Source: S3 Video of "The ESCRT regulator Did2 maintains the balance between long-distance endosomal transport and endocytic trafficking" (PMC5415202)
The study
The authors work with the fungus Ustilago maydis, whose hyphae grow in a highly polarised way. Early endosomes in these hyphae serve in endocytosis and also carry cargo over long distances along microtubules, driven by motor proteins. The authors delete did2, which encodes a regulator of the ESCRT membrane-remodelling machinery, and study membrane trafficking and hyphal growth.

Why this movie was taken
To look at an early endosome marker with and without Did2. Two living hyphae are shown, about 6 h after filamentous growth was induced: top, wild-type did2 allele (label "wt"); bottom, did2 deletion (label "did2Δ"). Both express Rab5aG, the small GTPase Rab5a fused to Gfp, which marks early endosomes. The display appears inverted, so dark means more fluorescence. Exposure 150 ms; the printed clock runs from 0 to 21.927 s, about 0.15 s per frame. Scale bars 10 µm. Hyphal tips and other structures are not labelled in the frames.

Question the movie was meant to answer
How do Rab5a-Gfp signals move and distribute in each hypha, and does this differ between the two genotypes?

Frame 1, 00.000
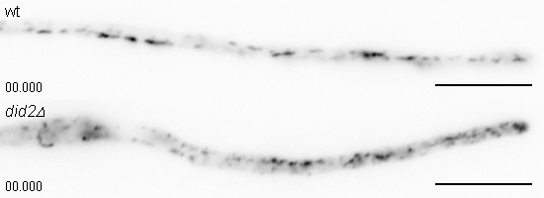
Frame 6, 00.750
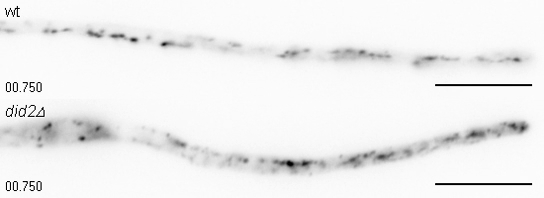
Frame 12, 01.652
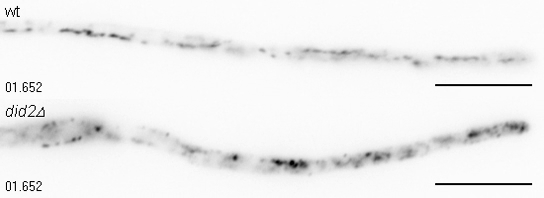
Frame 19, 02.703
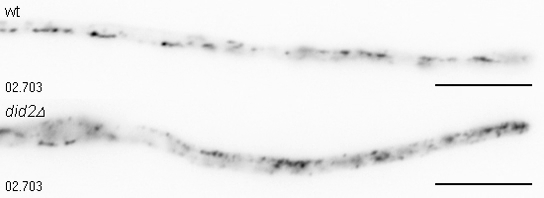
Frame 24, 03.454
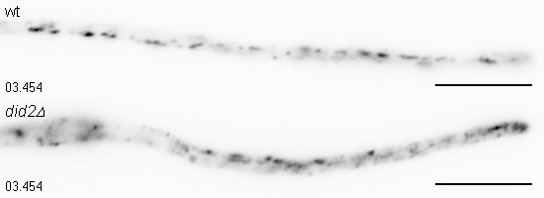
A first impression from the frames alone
A second reoccupied parking site at the front of the oval organelle, separate from the mid-hypha cluster. In the close-ups a Rab5a punctum sits at nearly the same position at the front of the wide part from 0 to about 5 s. It becomes one of several spots or blurs, and a punctum is again seen within a few tenths of a micron of that place at about 11-20 s. At about 17-20 s a second punctum roughly 1.2 µm farther back is equally fixed; it brightens strongly at about 19 s and dims without travelling. The notes treat these as separate pauses, but the repeated position suggests a docking site that outlives its occupants. Established: Did2 (Vps46) is a class E vps gene in budding yeast, where class E mutants build an endosomal compartment beside the vacuole. Inference: these spots, and perhaps the mid-hypha cluster, could be the hyphal counterpart, tethered to a vacuole or nucleus.

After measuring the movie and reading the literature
Endosomes linger at one spot in mutant cell
In the single Did2-lacking fungal cell filmed, endosome spots linger and meet at the tapering front of its wide part, but other places in the same cell hold spots as long, and a special docking site was not shown.

What cannot be tested comes first: this is one did2Δ hypha without an organelle marker, and none of the five other movies opened shows a Rab5a-labelled wide part. The tether, the organelle and dependence on Did2 are untested.

Early endosomes in this fungus run along microtubules. In the did2Δ hypha, the wide part holds a pale oval whose rim carries Rab5a spots and arcs. A spot does linger at its front, and drift is negligible. Five stationary segments lie within 0.43 µm of one another. Four follow almost without pause to frame 82; the fifth runs from 99 to 134. There is therefore one clear break, and at most one replacement. Two particles arrive, at about frames 64 and 94; each time one particle leaves and one stays. Whether the occupants changed cannot be told.

The second spot is one meeting event. Two neighbours become a single object at frames 123-124, clip the display, and later split. Local signal rises 22-45% depending on the box, while the whole wide part does not rise, so overlap alone is not enough; nearby spots moving in, or focus, must add.

Is the front site special? It ranks third to sixth among occupied places, behind tip and shaft sites. Recurrence tests are mixed. In the wide part, stops return within 3 px more than chance after short gaps (8 of 29 vs 4.1, p=0.037; first test p=0.106), but not when more than 3 s must pass (5 of 29, p=0.256), nor for bright spots (1 of 9, p=0.63). Across the hypha the excess survives the longer gap (34 of 142 vs 20.9, p=0.003), though not for bright spots (p=0.196). That goes against purely random stopping, so I raised the docking rival to 20%. Crowding or geometry would also make hot spots.

The paper accounts for most of this: corralled and static Rab5a rise in did2Δ (Fig 4B, 18 vs 20 hyphae). Its kymograph omits the wide part and arrows a corralled band that matches the mid-hypha cluster (inference). It reports no class E-like compartment in yeast cells (S2C), as in Aspergillus didBΔ. S6C shows a front clump beside vacuoles in one initial cell not labelled did2Δ.

I conclude that a lingering spot is real, a reoccupied dock is unproven, and the class E reading is unsupported. Vacuole and nuclear markers in many mutant and wild-type initial cells, with bleaching of the site, would decide.

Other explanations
1. Persistent docking or contact site (nucleus, vacuole, microtubule end): about 20%. For: 5 segments within 0.43 µm; a spot stays after each of 2 visitors; whole-hypha recurrence p=0.003; wide-part recurrence p=0.023-0.037 at short gaps. Against: only one clear break at the site; wide-part recurrence is lost when >3 s is required (p=0.196-0.256) and for bright spots (1 of 9, p=0.63); not the most occupied place. Hot spots could equally be geometry.
2. Rim or focus geometry (spots brighten where a curved rim is tangential to the focal plane): about 11%. For: arcs along the oval rim, frames 1, 102, 106; local flux rise not matched in the whole wide part. Against: spots last seconds with independent brightness.
3. Class E compartment beside the vacuole: about 4%. Against: the paper looked with FM4-64 and CMAC in did2Δ yeast cells and reports no class E-like compartment (S2C); A. nidulans didBΔ has none; small spots that exchange partners. Not tested in U. maydis hyphae with vacuole dyes beside Rab5a.

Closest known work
Nearest: PMC5415202 (source, opened). Same: stalled (corralled and static) Rab5a raised in did2Δ; class E compartment sought and not found in yeast cells. Left as new: only the location of one lingering spot and its meetings in one cell body, outside the published kymograph. PMC2884189 (opened, passages): A. nidulans didBΔ has no class E-like aggregates beside vacuoles, while tagged Vps32 makes static aggregates on vacuoles; different marker and cause. PMC4148197 (opened, passages): review; endosomes pause before dynein rebinding and mature toward subapical vacuoles; no reused site in those passages. PMC4466420 (not opened; search listing only). Searches found no paper on reused Rab5 parking sites in hyphae; the search covers titles and abstracts only.

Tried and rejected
Drift, duplicated frames and bleaching as causes: rejected. My earlier wording that the front spot is almost continuously occupied was too strong: it depends on tolerance, and frames 83-98 hold no stationary segment. My earlier wording that overlap explains much of the second spot's flare was also too strong: flux is not conserved in the small box and clipping hides the true peak. First crop cut the upper cell; redone. A blank mean-LoG map and background boxes overlapping other structures were not used. The recurrence nulls are approximate: seven-plus variants were run without correction for multiple tests, tracks may be fragmented, and nulls draw from spots in the same cell.

